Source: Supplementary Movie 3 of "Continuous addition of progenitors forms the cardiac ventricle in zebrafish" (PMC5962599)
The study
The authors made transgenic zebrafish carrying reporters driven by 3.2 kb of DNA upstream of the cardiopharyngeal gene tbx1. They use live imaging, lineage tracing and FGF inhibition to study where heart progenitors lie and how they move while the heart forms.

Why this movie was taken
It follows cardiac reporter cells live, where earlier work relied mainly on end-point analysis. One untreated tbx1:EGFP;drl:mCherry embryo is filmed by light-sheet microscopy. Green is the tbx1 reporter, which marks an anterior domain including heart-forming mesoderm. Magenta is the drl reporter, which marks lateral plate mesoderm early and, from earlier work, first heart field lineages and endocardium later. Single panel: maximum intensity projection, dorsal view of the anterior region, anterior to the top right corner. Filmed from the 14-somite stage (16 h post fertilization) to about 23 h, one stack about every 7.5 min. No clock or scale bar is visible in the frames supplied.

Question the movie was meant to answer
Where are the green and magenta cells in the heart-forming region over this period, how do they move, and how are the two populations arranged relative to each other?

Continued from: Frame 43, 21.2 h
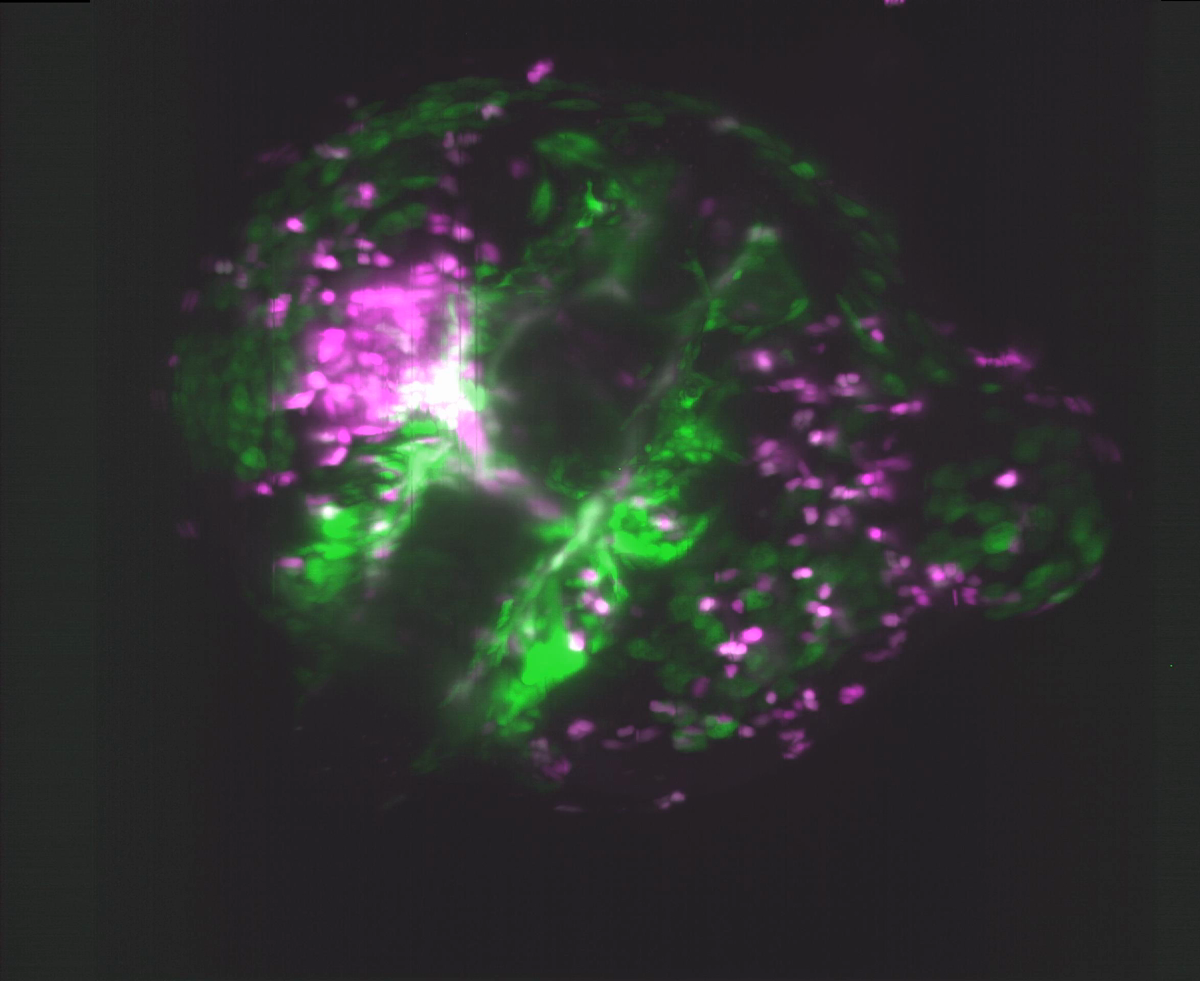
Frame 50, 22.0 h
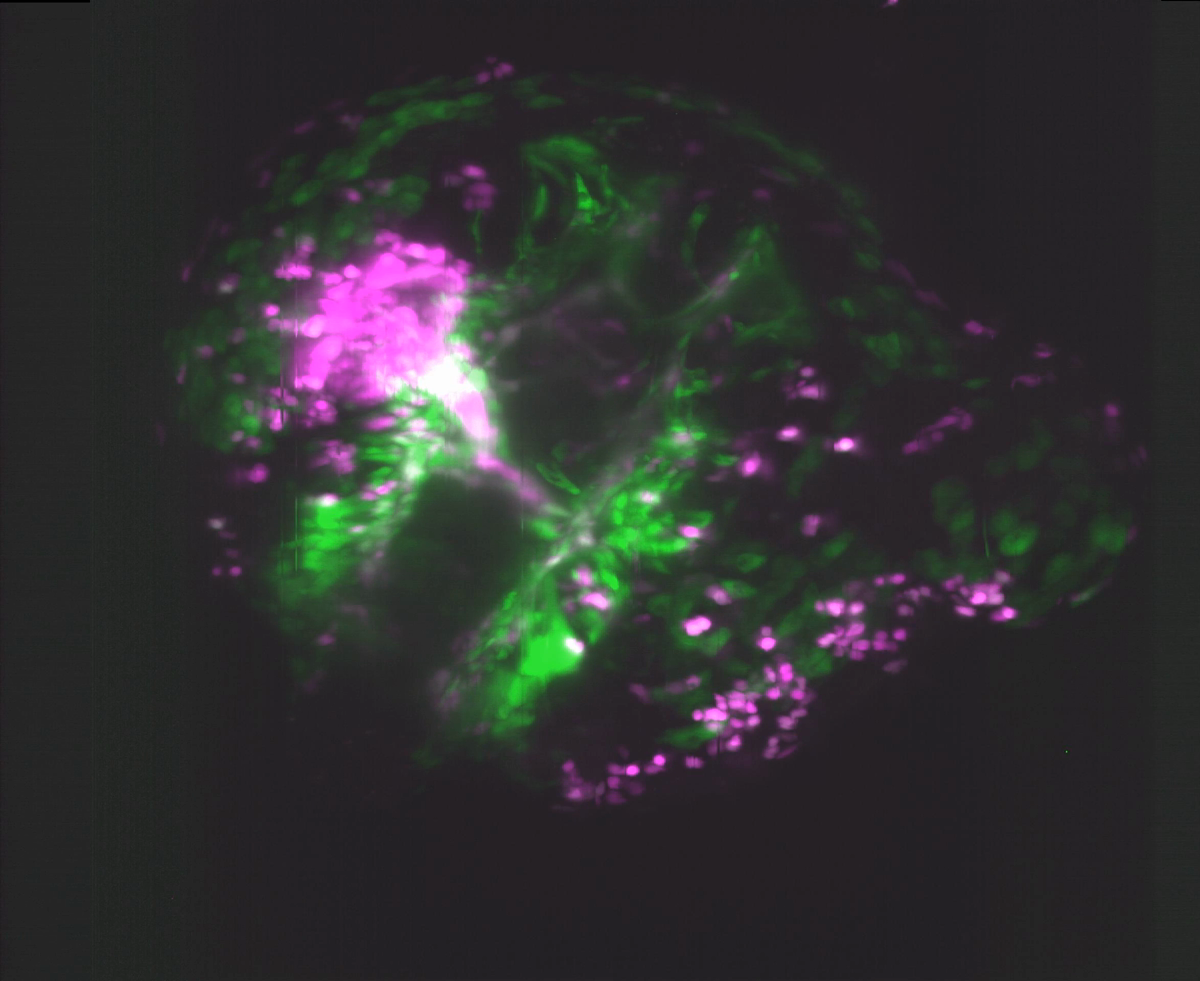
The heart is probably consolidating as a tube on the left, keeping its order rather than mixing. The drl-rich mass becomes more compact as its cells pack together and fewer loose cells remain around it. Between mass and midline, the mixed zone tapers into a longer, drl-rich wedge that continues into a thinner, sharper strand. Tbx1 cells flank the wedge on both sides, broadly on the posterior side and as a thin rim on the other. This fits drl-positive endocardium extending inside a tbx1-positive base. The posterior edge of the mixed zone stays comb-like, so contraction may be continuing, but the stack interval hides any rhythm.

A second faint drl strand appears from about 21.6 h between the left stripe's inner edge and the foot of the wedge, and by 22.0 h it reaches the first strand. With the right-hand link, it suggests that endothelium from both sides is joining the heart's midline end.

Right of the embryo, rounded drl-positive cells clear from much of the yolk after about 21.4 h and gather in clumps along the posterior outer margin by 21.9 h. Guided migration of macrophages or displacement with the yolk could do this. Carriage by blood flow is unlikely, because circulation is expected only from about 24 h (PMC7916704).

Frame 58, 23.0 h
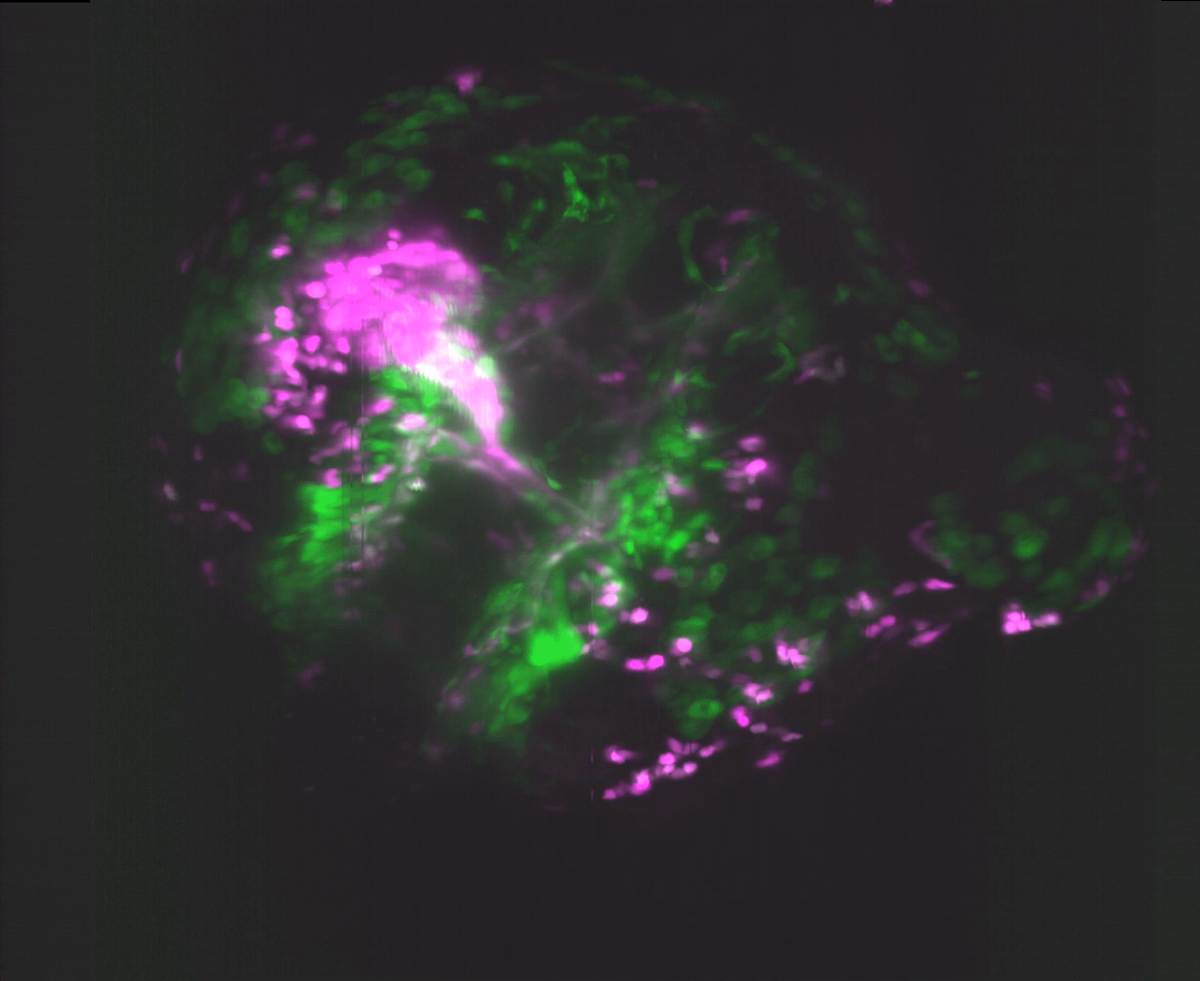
The heart lengthens as a leftward tube and is probably contracting. The comb-like edge of the mixed-signal zone, present since about 21 h, is now long, with regular teeth, as expected if tissue moves between slices of a stack. A small drl-positive cell beside the left stripe is also jagged, so neighbours may be tugged by the heart, or the embryo may be moving; rate and rhythm cannot be read. Synchronized contractions are reported at about 24 h (PMC7916704), so these would be early beats.

The drl-rich mass takes on a smoother, rounded anterior outline, and the mixed zone stretches toward the midline, keeping the drl-rich outer to tbx1-flanked midline order. Tbx1 cells fringe the mixed zone and wedge on both sides. This fits the tbx1 sheath around drl-positive endocardium that a 3D reconstruction from the same study shows at 22 to 23 h, so much of the mixed signal is probably sheath and core overlapping.

The strand from the left stripe's inner edge is now clear, and from about 22.5 h a further fine line runs from that stripe to the foot of the wedge. With the right-hand link, this suggests forming arteries on both sides joining the outflow end.

On the right yolk, the area covered by drl-positive cells falls by about a third, and by 23 h about half of the separate cells or small groups are elongated, as expected of spreading, adherent macrophages.

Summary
The zebrafish heart forms from paired mesodermal fields that meet at the midline, then lean left and lengthen as a tube. At 16.0 h, tbx1 cells form two stripes beside the neural midline, and dim, blurred drl patches lie under both. By about 16.5 h these patches merge at the midline, probably as endocardial precursors arriving first. By 17.6 h, other drl-positive cells, probably mainly primitive macrophages, are dispersing sideways. By 19.1 to 19.6 h the midline holds a lobe of tbx1-positive tissue around a paler, two-signal core, probably myocardial precursors gathering around endocardium, while the broader drl signal shifts left from about 18.6 h. The dense stripes stay apart, so they probably include much pharyngeal tissue. From 19.9 h a drl-rich mass builds up on the left, and by 21.2 h it is continuous with a mixed-signal zone and a strand to the midline. By 23.0 h this has become a smoother, elongated structure, probably a tube leaning toward its venous end, with tbx1 cells on both sides of its midline base. Comb-like edges from about 21 h suggest that contraction has begun.

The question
Partly. The tissue arrangement and the order of arrival are visible, but single-cell paths are not. Deep drl signal converges first (16.0 to 16.5 h), and small tbx1 cells reach the gap about two hours later (18.5 h). Both signals occupy the midline lobe by 19.6 h. At 21.2 and 23.0 h the order is drl-rich tissue on the outer left, a mixed zone, then a drl-rich strand toward the midline, flanked by tbx1 tissue that stays continuous with the left stripe. This fits the tbx1 sheath around drl-positive endocardium that the study's 3D reconstruction shows at 22 to 23 h. A companion movie of another embryo likewise shows a myl7-positive tube leaning left from a tbx1-positive midline base. Early-differentiating cells may therefore lead while tbx1 progenitors trail and can be added, but no cell is seen joining the tube. Saturation, projected depth and possible delayed mCherry detection leave true co-expression, the inward path of the tbx1 cells and individual fates unresolved.

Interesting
1. The heart may start contracting while it is still leaning left. Comb-like edges appear on the mixed zone at about 20.9 to 21.2 h and persist to 23.0 h, suggesting movement between slices. Some cells outside the heart are also jagged or striped, so movement of the embryo could contribute. Confidence is low to moderate. Fast single-plane imaging, with and without tnnt2a knockdown, would test this.

2. Fine drl-positive strands from both sides meet at the heart's midline end, the right one clear by 21.2 h and the left one joined by 22.0 h. They may be forming arteries joining endocardium, perhaps anchoring the arterial end while the tube leans left. Confidence is moderate for vessel identity and low for anchoring. An endothelial reporter such as kdrl, and laser cutting of one strand, would test each idea.

3. Presumed macrophages redistribute together on the right yolk, thinning centrally and gathering along the posterior margin; the area they cover falls by about half from 21.2 to 23.0 h. Guided migration, yolk movement or departure from view could explain it; transport by blood flow is unlikely before circulation begins at about 24 h (PMC7916704). Confidence is high for the redistribution and low for its cause. Tracking cells with an mpeg1 reporter, and repeating this in spi1b-depleted embryos, would help separate these explanations.

